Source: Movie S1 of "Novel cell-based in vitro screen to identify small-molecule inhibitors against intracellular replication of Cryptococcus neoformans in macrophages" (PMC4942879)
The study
The authors screen a library of approved drugs for compounds that limit growth of the fungus Cryptococcus neoformans inside macrophages, then film infected cells to test whether selected compounds affect maturation of the phagosomes that hold the yeast.

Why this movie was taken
According to its caption it is the untreated (no drug) condition, for comparison with carrier- and drug-treated cells; the frames carry no label, so a mix-up with the DMSO carrier movie cannot be excluded. Mouse macrophage-like J774A.1 cells, activated with PMA, were infected for 2 h with serum-opsonised yeast of strain H99-GFP, then filmed live at 37 °C in medium with LysoTracker Red. Single merged panel: brightfield (grey), GFP-expressing yeast (green), and LysoTracker Red (red), a dye that collects in acidic compartments. Yeast may be inside or outside macrophages. Images were captured every 5 min; the caption gives 4.5 h post infection as the end point. No clock is printed. Scale bar 5 µm.

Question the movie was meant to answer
Does the LysoTracker signal around yeast inside an untreated macrophage change over time, and if so when and where?

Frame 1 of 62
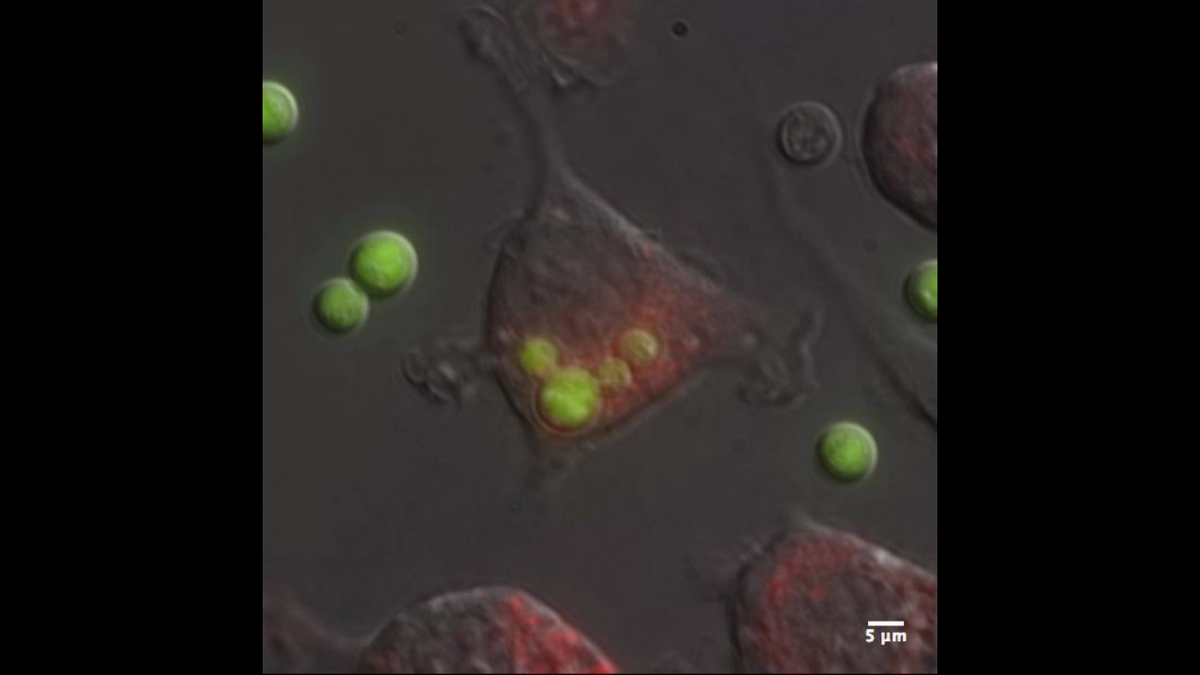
A PMA-activated J774 macrophage has engulfed opsonised *Cryptococcus*, and the film asks how acidic the compartments holding the yeast become. In macrophages generally, receptors bind opsonins, actin drives membrane around the yeast, and the phagosome matures by fusing with endosomes and lysosomes while V-ATPase pumps in protons. LysoTracker is a weak base trapped where pH is low, so dye filling a yeast's compartment would report acidification, though not killing. In the study's D9-treated cell the dye comes to fill the yeast itself while its GFP fades, so dye over the yeast body matters as much as a rim. *Cryptococcus* grows in acid, yet in other work some of its phagosomes acidify and then lose acidity, and others never acidify (PMC9538179).

The central macrophage is spread and polarised, with a long process and ruffled margins. Four GFP-bearing yeast, one large and three smaller, appear to lie inside it, clustered at one side. LysoTracker is concentrated in the cytoplasm around them, especially near the two dimmer yeast, probably marking lysosomes and late endosomes gathered there. Dye also overlies these two yeast, but no more strongly than the cytoplasm beside them, so vesicles above or below could supply it. No yeast has a strong, complete LysoTracker ring; the faint rim at the largest is ambiguous in this merged single plane. The weaker GFP of the two dimmer yeast could reflect lower expression, acid quenching or focus. Yeast outside, including a touching pair that may be mother and bud, lack LysoTracker, while neighbouring macrophages contain their own acidic vesicles.

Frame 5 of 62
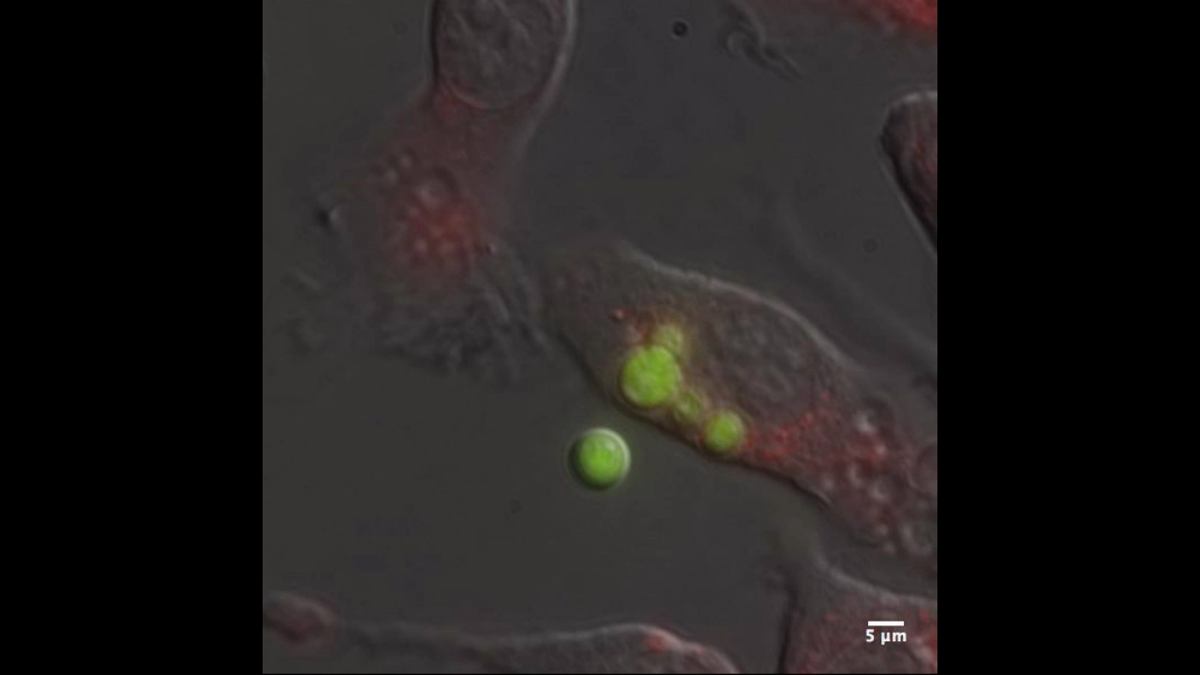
The infected macrophage has repolarised and is crawling, carrying its yeast along, and the dye around the smaller yeast is thinning as it goes. Within about 15 min it withdraws its long process, rounds that end off, and extends a broad, ruffling front on the opposite side, probably by actin-driven protrusion ahead and actomyosin contraction behind. All four yeast travel with the cell, beside its nucleus, which strengthens the case that they are internalised; the free yeast drifts independently.

LysoTracker-positive vesicles now lie mostly between the yeast and the advancing front, among clear round vacuoles that may be macropinosomes formed from ruffles; in macrophages PMA alone can drive macropinosome formation (PMC4310286). The dye over and around the two yeast nearest the front falls by about half, no faster than in the cytoplasm beside them. Less dye also surrounds the largest yeast, and none has gained a distinct ring. This looks more like lysosomes being redistributed as the cell repolarises than a change in phagosome pH, although bleaching and focus could contribute. The yeast nearest the front, dim at first, regains GFP in the first step, before the dye around it has fallen much, so focus explains its earlier dimness better than low expression or acid quenching.

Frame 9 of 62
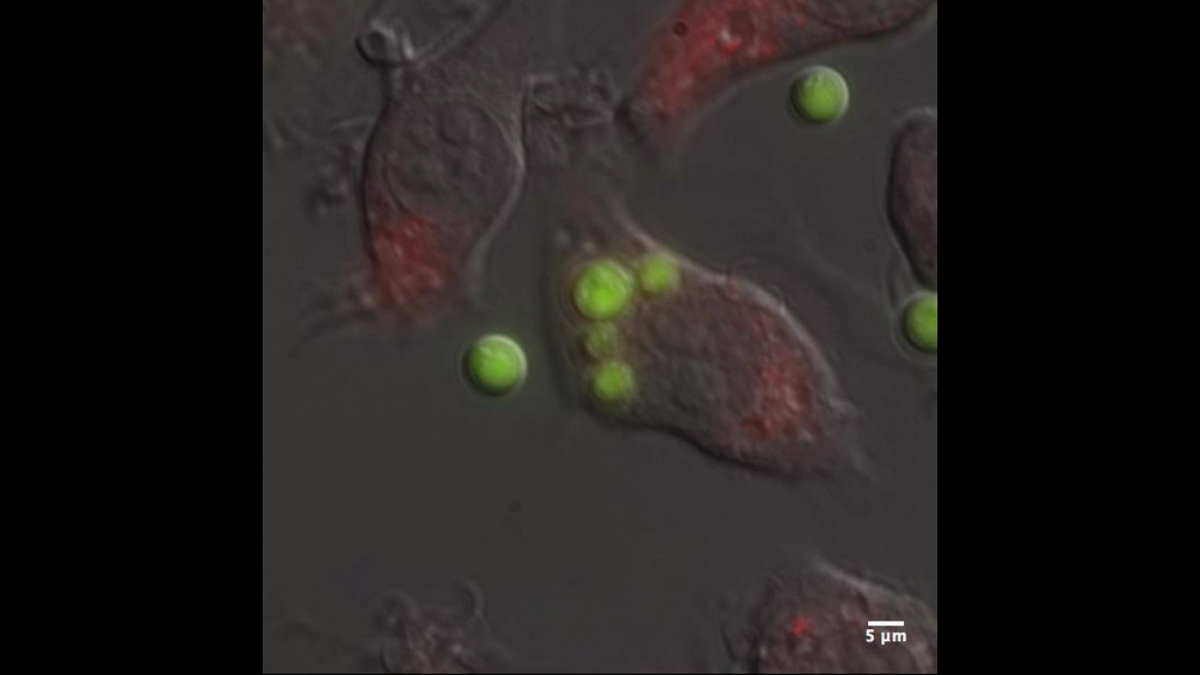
The macrophage abandons its advance: it stays elongated for most of the interval, then pulls its broad front back within about one frame step, becomes compact and carries its yeast about 9 µm the other way. Protrusion at the old front has probably given way to actomyosin contraction, and because the cell body shifts toward its yeast-bearing end, this may be the start of a reversal.

The contraction leaves yeast and acidic vesicles on opposite sides of what appears to be the nucleus. The four yeast stay together and spread into an arc at the yeast-bearing end, while most LysoTracker signal collects behind the shortened old front; the clear vacuoles there are no longer distinct, having shrunk or left focus. Lysosomes may be following the cell's microtubule organisation, but no marker shows this.

Faint LysoTracker edges beside the yeast come and go, and none persists as a ring, so sustained phagosome acidification is still not evident. The yeast number is unchanged, with no visible budding, and the smallest remains the dimmest in GFP.

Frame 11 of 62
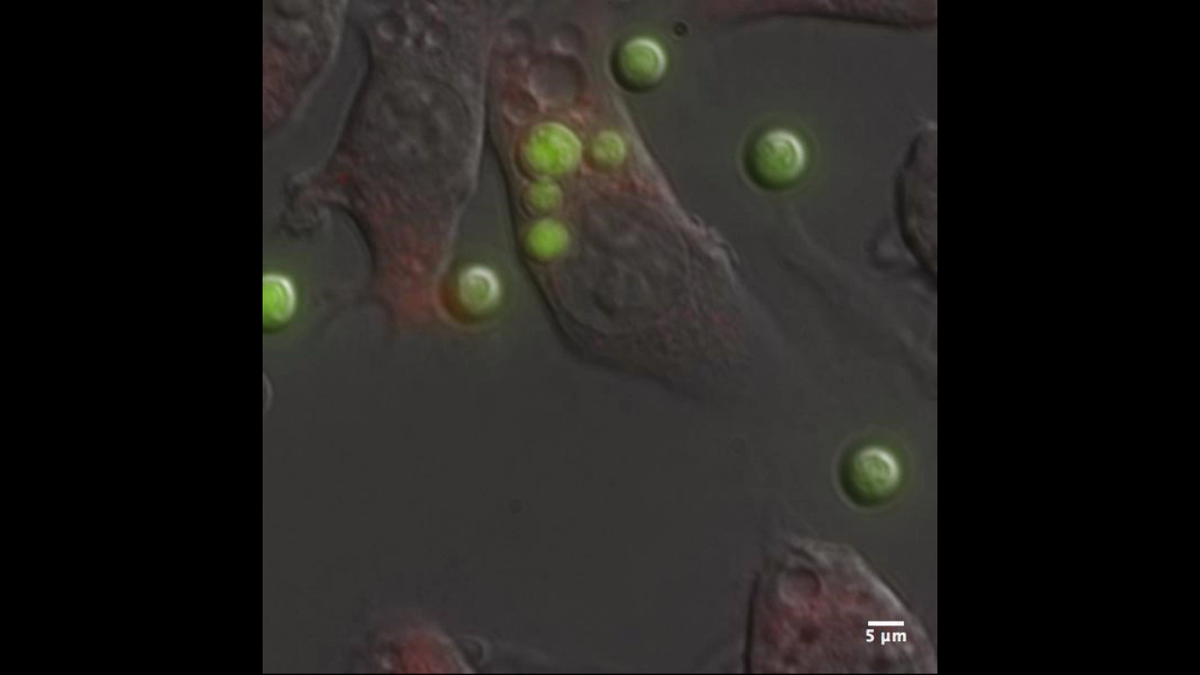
The macrophage reverses polarity and moves off with its yeast-bearing end leading. That end first ruffles and widens while the old front thins into a tail, then the whole cell, nucleus included, shifts well over a yeast diameter, mostly in the last frame step, when the largest yeast travels about 15 µm. The earlier contraction fits the start of this reversal.

Acidic vesicles redistribute with the new polarity. LysoTracker fades to scattered puncta at the old front and now lies between the yeast and nucleus, and among large clear vacuoles ahead of the yeast. These vacuoles, probably macropinosomes, lack obvious dye inside. The neighbour's dye also looks weaker, so focus may contribute.

All four yeast remain. The largest has a faint, uneven LysoTracker edge, but nearby vesicles could produce it, so phagosome acidification is unproven. A free yeast now abuts the neighbour's acidic tip, and its dye-positive edge does not establish uptake.

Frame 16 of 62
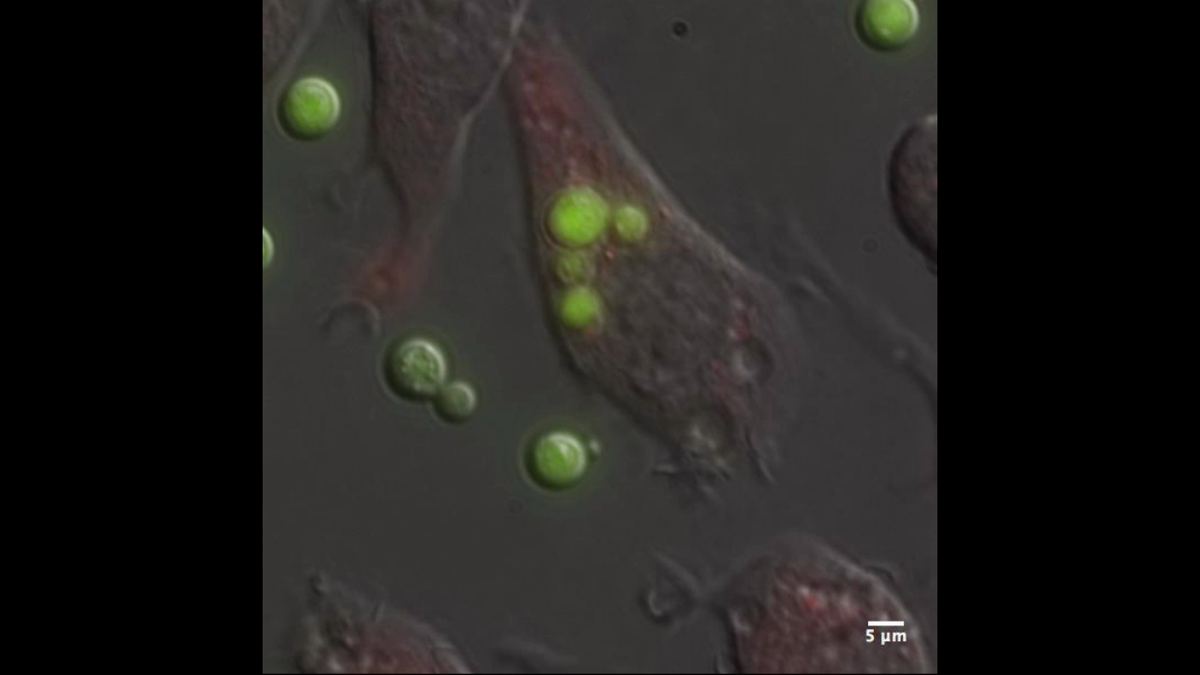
The macrophage reverses again, so its move with the yeast-bearing end leading was short-lived. Over about 20 min that end narrows into a tail, while the nuclear end spreads, ruffles and now leads, carrying all four yeast about 10 µm, a little over one diameter of the largest, in a steady drift.

The large vacuoles beyond the yeast shrink and disappear in turn, and LysoTracker-positive cytoplasm fills the narrowing tail. In macrophages generally, macropinosomes lose ions and water and shrink (PMC9203271), and can fuse with lysosomes, which would fit, though focus could contribute. New clear vacuoles appear behind the ruffling front, with acidic puncta beside one, probably a fresh round of macropinocytosis.

Small bright puncta gather between the yeast and nucleus, but no yeast gains a lasting ring; sustained phagosome acidification remains unshown. The small dim yeast's weaker GFP at the end is probably focus.

The neighbour extends a dye-containing process but does not retain the yeast it touched. Free yeast drift past both cells without visible uptake.

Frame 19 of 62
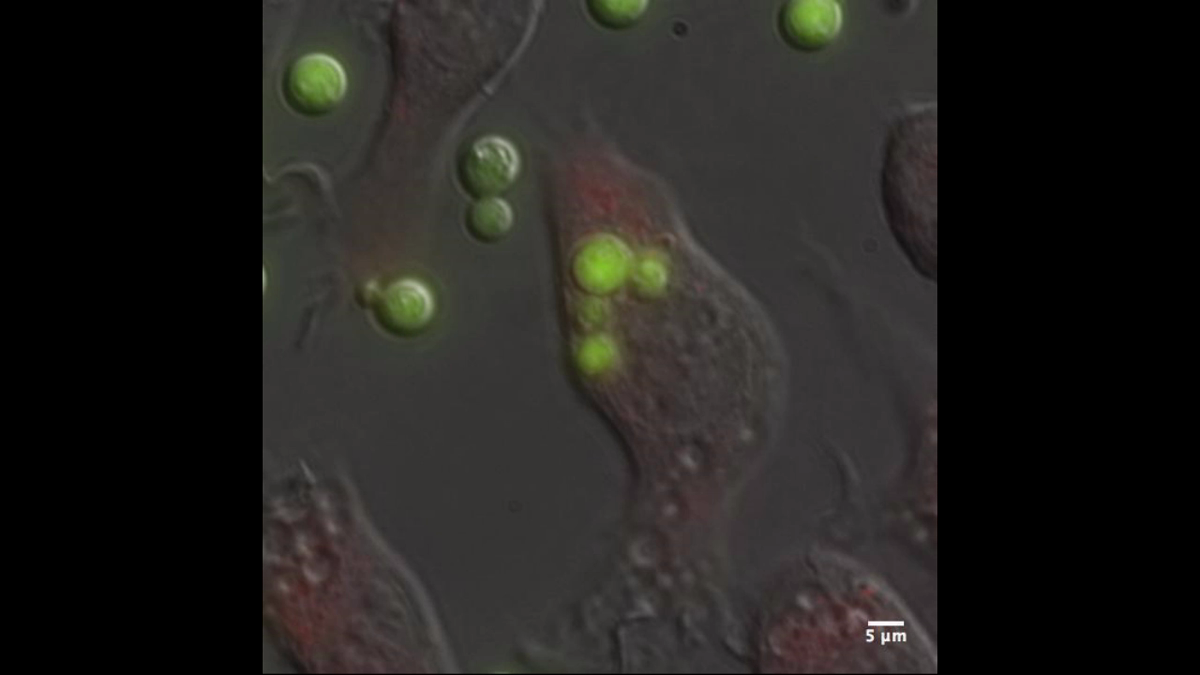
The macrophage keeps going in the direction it had just chosen, so this reversal is holding for now. The nuclear end stretches into a long process with a ruffling front that reaches toward the neighbouring cell. The tail then releases and blunts, mostly in the last frame step, probably through loss of adhesion and actomyosin contraction. The yeast advance nearly one large-yeast diameter and keep their arrangement.

The two large vacuoles behind the old front give way to smaller ones, while many small clear vacuoles appear near the new front. This supports ongoing macropinocytosis and shrinkage, though individual vacuoles cannot be traced.

LysoTracker is densest in the shortened tail beside the largest yeast, probably because acidic vesicles are packed into less space. No yeast gains a persistent ring. One small yeast loses GFP and regains it within a frame step, which fits focus rather than damage.

A free yeast carries what is probably a bud, now more prominent through growth or rotation; no engulfed yeast visibly buds.

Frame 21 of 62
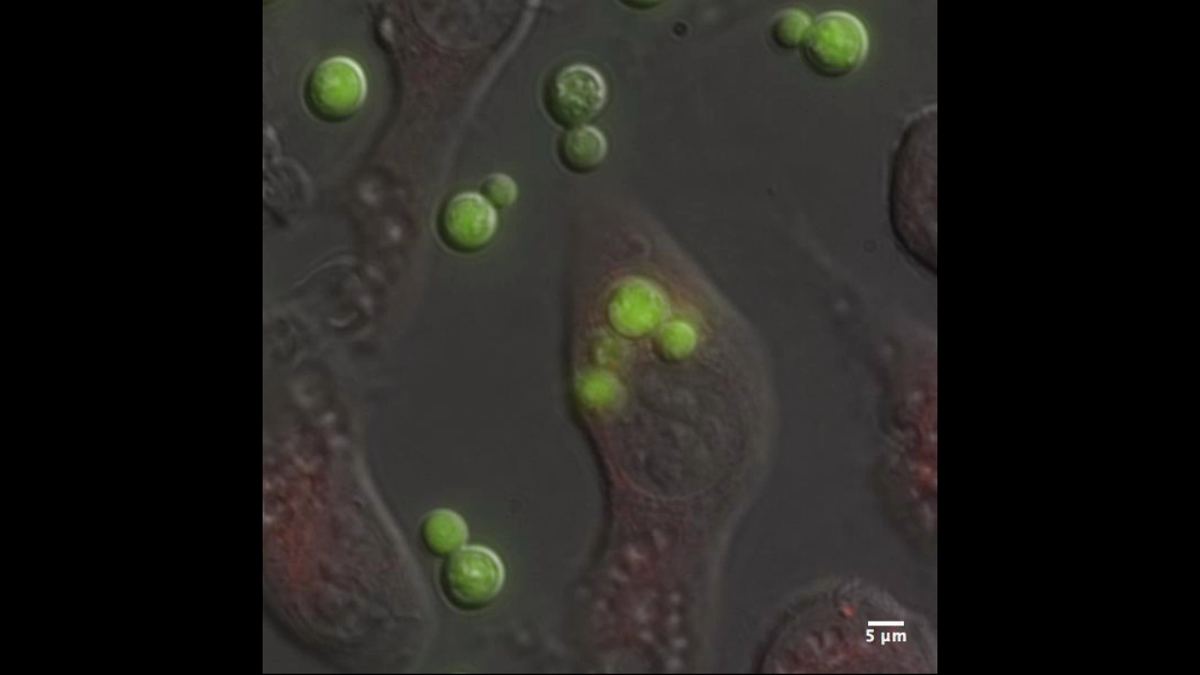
The macrophage commits to this direction: within about 10 min its ruffling front extends out of view beyond the nuclear end, and the trailing end draws in behind. The largest yeast advances about one of its own diameters, while the two yeast at the cell's edge move less, so the cluster swings into an arc capping the rear of the now clearly outlined nucleus.

LysoTracker fades from the tail in both steps and appears among many small clear vacuoles in the advancing process. Acidic vesicles are probably moving forward, with macropinosomes supplied by the ruffles; thinning of the tail or focus could also lower the signal there. Some dye borders the largest yeast and its neighbour, and a few spots overlie the dim one, but the edges are uneven, so phagosome acidification remains unproven.

Outside, the yeast that touched the neighbour drifts away showing a larger bud; growth is likely, though rotation probably exaggerates it. No engulfed yeast visibly buds.

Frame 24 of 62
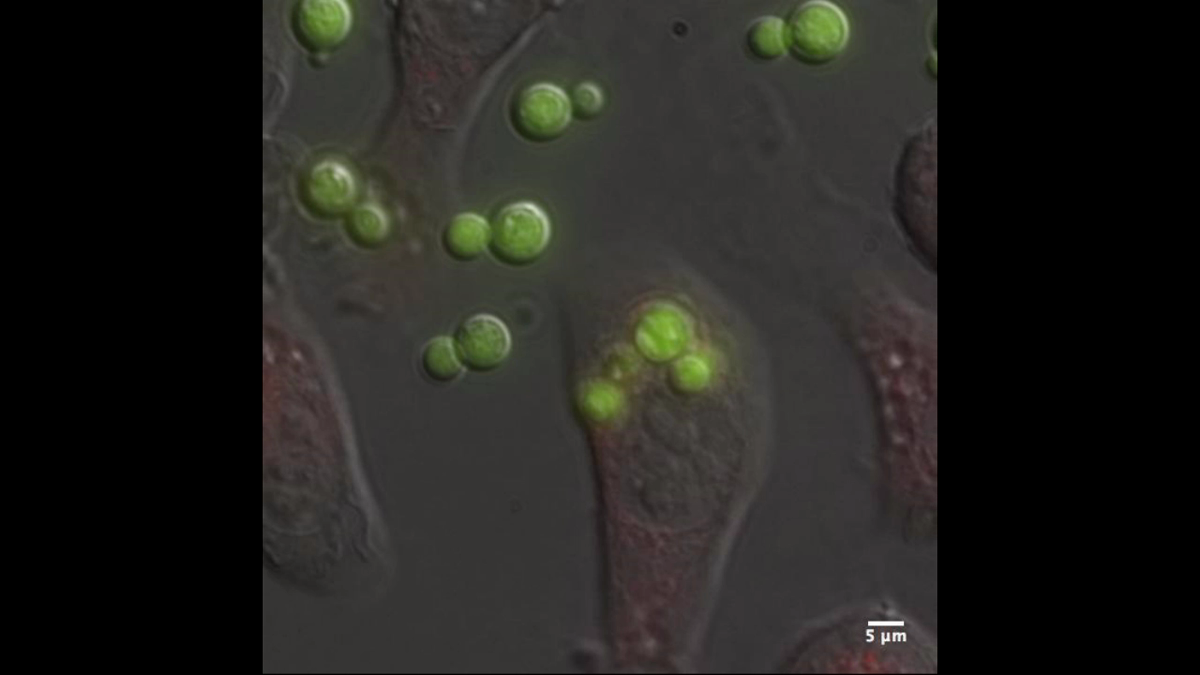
The macrophage keeps the same polarity and completes another step of tail retraction. Over roughly 10 min the tapered tail shortens and blunts, probably as rear adhesions release and actomyosin contracts. The nucleus moves forward and the largest yeast follows by about two-thirds of its own diameter; the yeast at the cell edge moves less, tightening the cluster against the nucleus.

Many clear vacuoles in the advancing process become smaller or indistinct, leaving more uniform LysoTracker-positive cytoplasm. This fits macropinosome shrinkage and maturation, though focus could contribute. Spots of dye near the dim yeast strengthen and then weaken, while the largest yeast has a thin, broken edge of dye on its tail side. Acidic vesicles crowded there by retraction could produce that edge, so sustained phagosome acidification remains unshown.

Free budded yeast continue drifting. One near the upper neighbour reveals a small bud, probably through rotation, while none of the four engulfed yeast visibly buds.

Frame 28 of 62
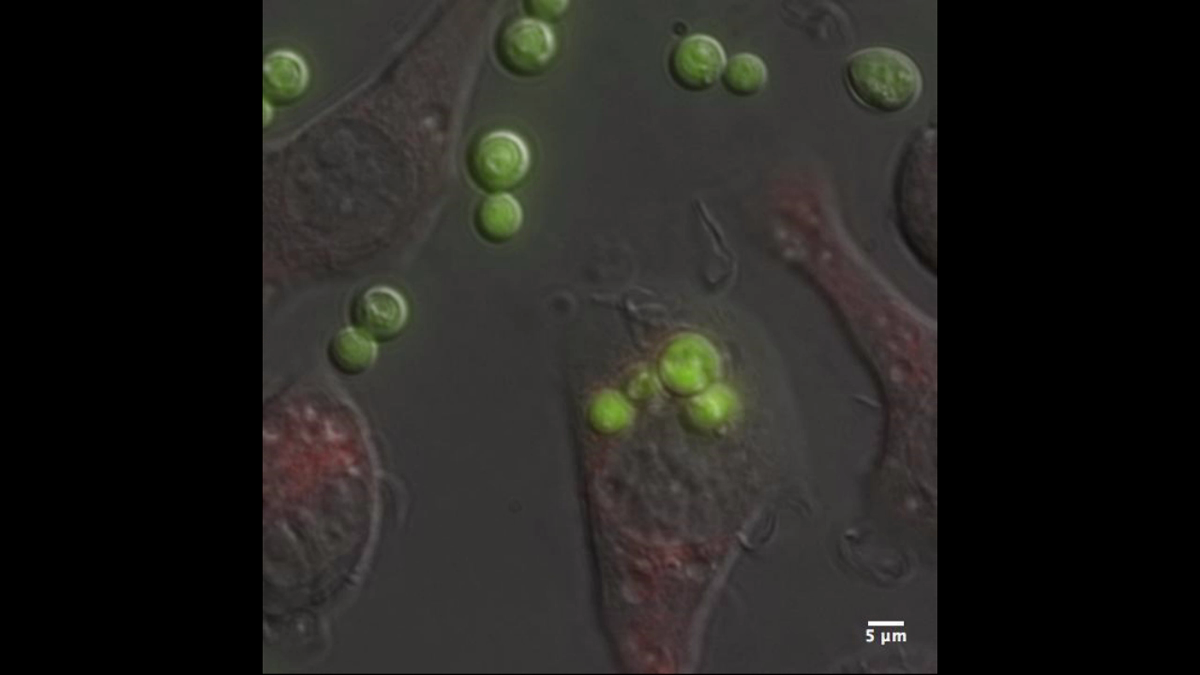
The macrophage stalls and may be preparing to reverse again. The yeast cluster moves forward first, the largest by about three-quarters of its diameter, then stops while the nucleus barely shifts. By the end, the yeast-bearing rear has broadened into a thin skirt with curled ruffles, and the process beyond the nucleus tapers. Actin-driven protrusion has probably restarted at the former rear, though such ruffles appear around other cells too, so a shift in focus may have helped reveal them.

LysoTracker strengthens in the process next to the nucleus, among small clear vacuoles, mostly late in the interval. Acidic vesicles may be concentrating there, but neighbours brighten as well, so focus may contribute. The largest yeast keeps only a patchy edge of dye and the others gain no ring; sustained phagosome acidification remains unshown. The small dim yeast looks sharper, again fitting focus, and the small yeast beside the largest becomes elongated and blurred, as if something overlaps it.

The upper neighbour crawls in without visibly engulfing passing yeast. One free yeast's bud appears progressively larger, probably through growth plus rotation; no engulfed yeast clearly buds.

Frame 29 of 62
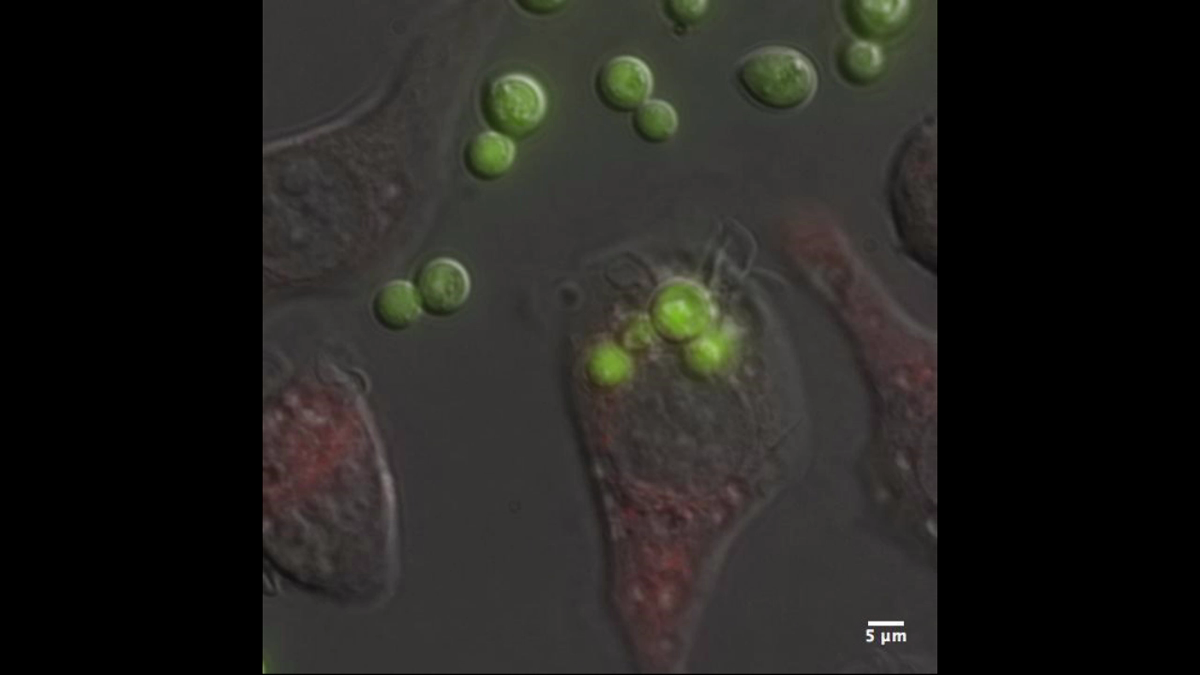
The macrophage does reverse: the stall ends within one frame step, and the yeast-bearing end now leads. The largest yeast advances nearly its own diameter and the nucleus moves about as far, while the process beyond it narrows into a tail. Curled ruffles now crowd just ahead of the largest yeast, so the cell body has probably been pulled into the skirt it had already spread, with actin-driven protrusion ahead and actomyosin contraction behind.

The four yeast keep their arrangement, fitting cargo carried with the nucleus. LysoTracker stays mainly at the nucleus's rear edge and in the tail, so the acidic vesicles have moved with the cell but have not redistributed toward the new front. Faint dye remains beside the two smaller yeast at the cell's edge; the pale rim of the largest looks mostly like brightfield contrast. Sustained phagosome acidification remains unshown.

Free yeast pairs turn as units while drifting, supporting mother–bud attachment; none is visibly engulfed.

